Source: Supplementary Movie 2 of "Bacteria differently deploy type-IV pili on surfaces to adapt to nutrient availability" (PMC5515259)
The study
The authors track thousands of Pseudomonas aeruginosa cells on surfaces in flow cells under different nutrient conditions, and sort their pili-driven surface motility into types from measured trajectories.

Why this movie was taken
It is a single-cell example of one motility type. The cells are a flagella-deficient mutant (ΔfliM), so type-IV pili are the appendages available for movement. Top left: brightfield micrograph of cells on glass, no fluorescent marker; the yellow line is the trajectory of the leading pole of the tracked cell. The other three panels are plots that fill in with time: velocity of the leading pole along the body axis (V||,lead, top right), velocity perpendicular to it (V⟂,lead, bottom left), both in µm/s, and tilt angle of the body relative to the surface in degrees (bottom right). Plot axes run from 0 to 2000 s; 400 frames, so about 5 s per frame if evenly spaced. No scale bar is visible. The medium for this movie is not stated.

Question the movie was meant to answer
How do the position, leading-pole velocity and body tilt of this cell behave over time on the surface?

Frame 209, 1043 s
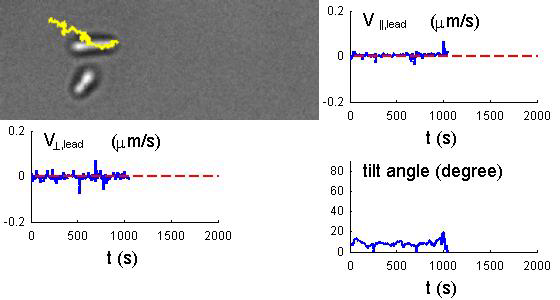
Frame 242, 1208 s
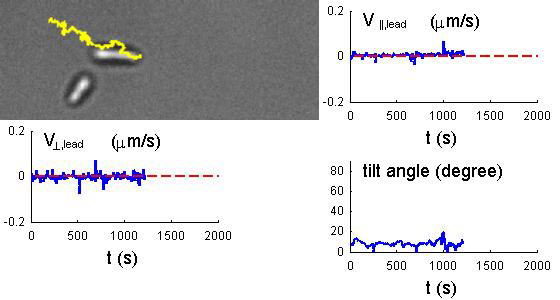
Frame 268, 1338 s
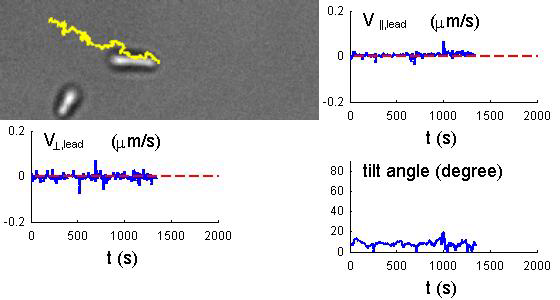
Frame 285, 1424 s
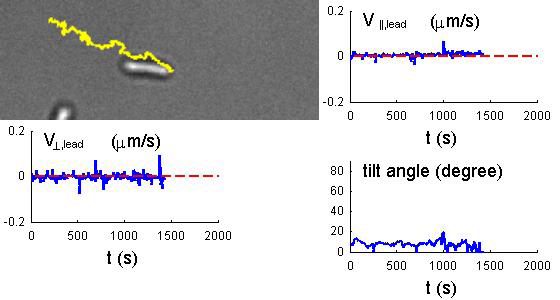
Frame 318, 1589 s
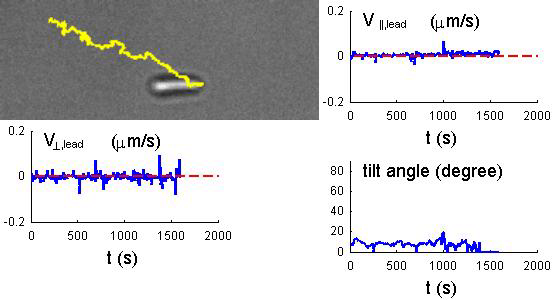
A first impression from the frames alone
Sustained oblique (crab-like) crawling, then the body and path re-align at a sharp bend. Seen: from about 1260 to 1540 s the leading pole follows a fairly straight line tipped roughly 35-40° from horizontal, while the body lies only about 0-10° from horizontal. The rod therefore advances about 30° off its own axis for minutes, and the whole body is carried sideways. After about 1590 s the path bends and runs within roughly 10° of the axis. The notes describe one broadside slide (1504-1534 s), but the sideways component appears to start well before it. The V⟂ plot hardly shows this, because a steady bias of a few nm/s is lost under the spikes. Inference: pili at both poles, or pili splayed to one side, may pull persistently off-axis, so the cell is carried along the resultant of two anchored ends. A change in pilus engagement could then restore axial crawling. A steady sideways push by flow could do the same, but the abrupt loss of the sideways component at the bend would then need explaining. Established: twitching rods are usually described as moving roughly along their axis, with off-axis snaps.

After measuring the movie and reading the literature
Twitching cell slides obliquely, then partly straightens
One bacterium pulling itself over glass with its pili moved about 27 degrees off its own long axis for roughly four minutes, jumped sideways, turned, and then crawled somewhat closer to its axis; no other cell measured here did this for as long.

What could not be tested comes first: no pili are labelled, the flow direction is not given, there is no fixed mark on the glass, and only one cell shows the episode. The cause is therefore open.

The movie shows one flagella-less Pseudomonas aeruginosa cell crawling slowly on glass with type-IV pili. The first reader claimed that for several minutes the rod advanced well off its axis and that path and body realigned at a sharp bend.

The first half holds for this cell. I fitted the rod in each frame with the drawn trail hidden. In frames 252-300, before the broadside slide, the centre moved 37.8 px along the body and 19.5 px across it, a 27° offset; the trail tip, read separately, gives 24°. The rod translated with little rotation. The gain is spread over the window and survives removal of the largest steps. The slide adds 10.2 px.

The second half holds only in part. The offset falls to 2° just after the slide, rises to 18° in frames 318-340, then settles at 4-8°. The ranges before (21-33°) and after (0-19°) nearly touch, and the earlier track (6-32°) overlaps the window, which was chosen by eye. The plotted perpendicular velocity does not separate the periods. The net drift is to one side in 7 of 8 windows, not always.

A neighbouring cell travelled along its own axis, against stage drift, but it leaves at about frame 280. A non-motile cell measured the same way shows no net motion. Of two other crawlers, none repeats an episode of this length: the bipolar one switches sides, and the unipolar one stays within 14°.

Off-axis pilus pulling is the likeliest cause, but whether one or both poles pulled, or many small retractions added up between frames, cannot be told.

The source paper plots this kind of track in Figure 1c without comment and reports no lateral bias in the median. Its model draws oblique motion under two-pole pulling, and Supplementary Figure 1a shows poles on offset tracks. Other papers use the angle between body and velocity routinely. What remains new is small: one measured episode in one cell, of a kind the field already allows.

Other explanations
1. Many small off-axis retractions, blurred by the 5 s frame interval (acquisition was 10 fps). The gain looks like a fine staircase. About 20%; the same motors on a finer time scale, but with no persistent pull.

2. Stage drift. Both cells move down the image in the window, which counts for it. Against: the neighbour's motion lies along its own axis within 2° (frames 250-272) to 5° (252-276), and subtracting enough drift would make that cell move obliquely. There is no fixed debris, and the neighbour leaves at about frame 280, so the end of the window and the slide are unchecked. About 10%.

3. Flow push. Medium flowed at a constant 3 ml/h, direction not given. Constant flow alone would not explain a change after the slide, but that change is itself weak. About 6%.

4. Tracking artefact from the trail over the cell or a biased axis. Fitted centre and separately read trail tip agree within 3° over the window. About 4%.

5. The slide alone makes the oblique path. Rejected: frames 252-300 exclude it and still give 27°.

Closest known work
Nearest: PMC5515259, the source paper (opened). Same cell; resolves leading-pole velocity along and across the body, and its model allows oblique translation under two-pole pulling. Left as new: only the measured minutes-long one-sided episode in one cell.

PMC5385500 (opened, passages): pilus model of P. aeruginosa twitching. Defines the angle between cell axis and velocity and compares its distribution with experiment for fast slingshots (peaks at 90°). Differs: fast jumps, not slow oblique crawling.

PMC11125545 (opened, passages): uses the variance of the angle between body axis and leading-pole velocity to fit tracking data, so off-axis motion is a routine statistic. Differs: per 0.12 µm step; no persistent episodes in the passages read.

PMC4263163 (opened, passages): two-point tracking of crawling ΔfliM cells, pulls and slingshots. Differs: no sustained sideways drift in the passages read.

Searches for oblique, sideways or crab-like twitching showed no such episode in titles or openings; full texts were not searched.

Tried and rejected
Threshold-and-moments tracking merged the tracked cell with its neighbour at about frames 181-229 and was biased by the trail. A first rod fit lost the cell after about frame 205. Both were replaced by a bounded fit. A first attempt to track the other movies returned nothing and was rerun smaller. Reading perpendicular velocity off the plot was too coarse (about 5 nm/s per pixel, with an offset everywhere) and did not support a difference between periods. My earlier statement that Movie 8 repeats the finding is withdrawn, because its off-axis side alternates; so is the statement that the cell drifts to one side throughout.

